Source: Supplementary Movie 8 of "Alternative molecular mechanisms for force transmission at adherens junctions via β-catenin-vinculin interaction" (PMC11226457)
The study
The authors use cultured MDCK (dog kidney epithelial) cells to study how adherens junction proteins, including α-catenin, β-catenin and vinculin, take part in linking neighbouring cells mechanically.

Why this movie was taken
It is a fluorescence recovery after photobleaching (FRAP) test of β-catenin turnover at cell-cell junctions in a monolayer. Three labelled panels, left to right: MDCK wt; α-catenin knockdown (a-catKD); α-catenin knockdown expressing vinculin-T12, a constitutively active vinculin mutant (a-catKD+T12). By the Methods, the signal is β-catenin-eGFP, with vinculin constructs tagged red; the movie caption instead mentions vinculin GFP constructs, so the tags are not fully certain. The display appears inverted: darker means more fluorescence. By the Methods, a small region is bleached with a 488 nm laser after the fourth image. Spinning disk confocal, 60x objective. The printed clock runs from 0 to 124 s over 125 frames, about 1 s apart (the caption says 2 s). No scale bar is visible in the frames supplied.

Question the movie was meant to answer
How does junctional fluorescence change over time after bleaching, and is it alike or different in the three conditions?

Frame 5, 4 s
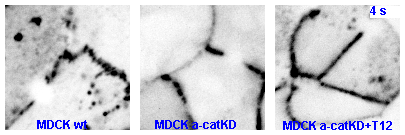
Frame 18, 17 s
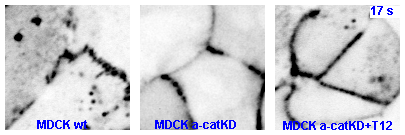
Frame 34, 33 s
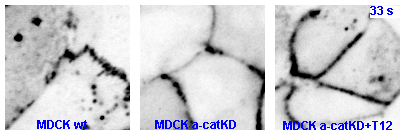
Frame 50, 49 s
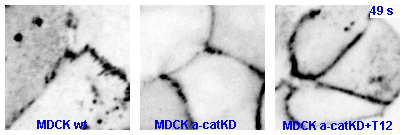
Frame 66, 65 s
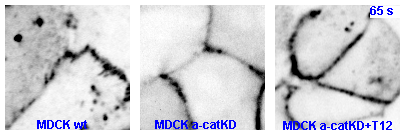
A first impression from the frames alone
The bleached knockdown contact appears to go from straight to arched. Before the bleach this contact runs almost straight between its vertices. Over the next 30–60 s the flank next to the upper vertex seems to flatten, and the returning thin line bows toward the upper-right cell, while the vertices shift only slightly. The earlier notes said the flanks hold their positions, so this qualifies them. Inference: an arc suggests lower line tension relative to the pressure difference between the cells. It could follow phototoxic damage to the few remaining actin links, or it could be ordinary contact fluctuation where actin anchorage is weak. If bleaching slackens a contact, FRAP would be disturbing the mechanics it is meant to observe.

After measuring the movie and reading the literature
Bleached contact was already curved before bleaching
The one bleached contact between α-catenin-depleted cells was already bowed before the laser pulse; it bowed only about a quarter of a micron more, slowly and mainly beside one shifting corner, so the movie does not show that bleaching slackened it.

The tests that would show a laser effect cannot be run here: there are only 4 pre-bleach frames, one bleached knockdown contact, and no second FRAP movie. What follows concerns that one contact.

A cell-cell contact bows when its tension is low relative to the pressure difference across it. The first reader saw this contact go from straight to arched and suggested that bleaching may slacken it.

The starting point is wrong. The contact is bowed by about 3 px (0.6 µm on about 12 µm) in 4 of 4 frames before the bleach, and the authors' Fig 4f shows it arched at -4 s. I infer that the thick, saturated band hid the curve.

A smaller change is real. Two fitting methods give an extra 1.3-1.6 px by the end, about 0.3 µm, and artificially bent images show that the method would detect it. The reader was right that the upper flank flattens. But the change lies mostly next to the upper vertex: the middle window, holding the bleached gap, keeps its curvature (2.15 to 2.22 px), while the left window goes from 0.43 to 1.5-1.9 px.

The timing and place do not point to the laser. Bow is unchanged for about 20 s, whereas cut junctions in this paper recoil mostly within seconds (Fig 4d). The upper vertex and the unbleached top contact shift 2-3 px, and that top contact straightens by 4.6-5.9% of its length, more than the bleached contact bows (2.4-2.8%). The corner as a whole is being remodelled. The bleached wild-type contact did not gain bow.

Some measurements go against me. Of 6 unbleached contacts, 2 change shape by more, but both straighten; none bows outward as much. The knockdown controls are about half as long, so the match is imperfect. The top contact also blurs with time, and two camera hot pixels show that the panel was realigned for a 2-3 px drift. Focus drift across a slanted contact is therefore a serious alternative (about 20%).

The paper does not discuss contact shape after FRAP; Fig 4 and the searched supplements hold nothing further. Its ablation data support lower tension in knockdown cells, which says nothing about bleaching. The nearest paper opened, PMC4457789, reports MDCK contact lines that fluctuate without net displacement; nothing established here goes beyond that.

Conclusion: slackening by bleaching is not supported (about 10%). Ordinary remodelling at one corner is the likeliest reading (about 62%). The shape change is seen; every cause is inferred.

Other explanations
(a) Focus drift across a slanted lateral contact, about 20%. For: xy drift is proven, and the top contact blurs over time (fitted width 2.07 to 2.67 px). Against: the bleached contact itself does not blur (2.46 to 2.18), nor do KD right (2.44 to 2.50) or KD lower left (2.49 to 2.54) by much. Needs a z stack; cannot be tested here.
(b) Bleach- or light-induced slackening, about 10%. For: bow rises only after the bleach, and no unbleached contact bows outward as much. Against: about 20 s of no change, whereas cut junctions in this paper recoil mostly in the first seconds (Fig 4d); no change in the middle window holding the bleached gap; bleached WT contact does not gain bow. The test needed (longer pre-bleach baseline, lower dose, many junctions) cannot be run: there are 4 pre-bleach frames.
(c) Redistribution of signal within a broad band, about 8%. For: the left flank loses signal. Against: both edges shift the same way.
(d) Alignment warp: effectively excluded; two hot pixels about 100 px apart move together.

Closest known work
Nearest opened: PMC4457789 (passages). MDCK cells, FRAP of E-cadherin; junction lines fluctuate in direction without net displacement over 10 min. Same: MDCK contact lines fluctuate. Differs: no α-catenin knockdown and no bow measurement in the passages read. Left as new: nothing established; only one contact's 0.3 µm change.
PMC6689668 (opened, passages): vinculin-KO Eph4 sheets have stochastically distorted junctions and more cell movement. Differs: vinculin KO, no bleaching.
PMC6787039 (opened, passages): curvature as a tension/pressure readout, with a warning that tiny curvatures are hard to determine.
PMC12346661 (opened, passages): MDCK tortuosity unchanged although cortical stiffness fell.
PMC5703647, PMC6291457 (not opened; search text only): junction length fluctuations and junction straightness.
No paper on bleach-induced bowing appeared in the searches made.

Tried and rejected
Corrected from my first draft: (1) I had counted the unbleached stretch of the T12 bleached contact as an unbleached control; it is now separate. (2) I had called the change "no larger than unbleached contacts"; only 2 of 6 change more, and both straighten. (3) I had said sharpness did not fall without measuring it; the top contact does blur, so focus drift is raised from 12% to 20%.
Rejected: alignment warp; one-edge fading; method blindness (injected bows); centroid bias (Gaussian agrees). Dropped: KD left contact, too faint (the two methods disagree in sign). Trace invalid just after the bleach in the gap (frames 5-9), and the WT gap is untraceable early. Two scripts failed and were rerun.

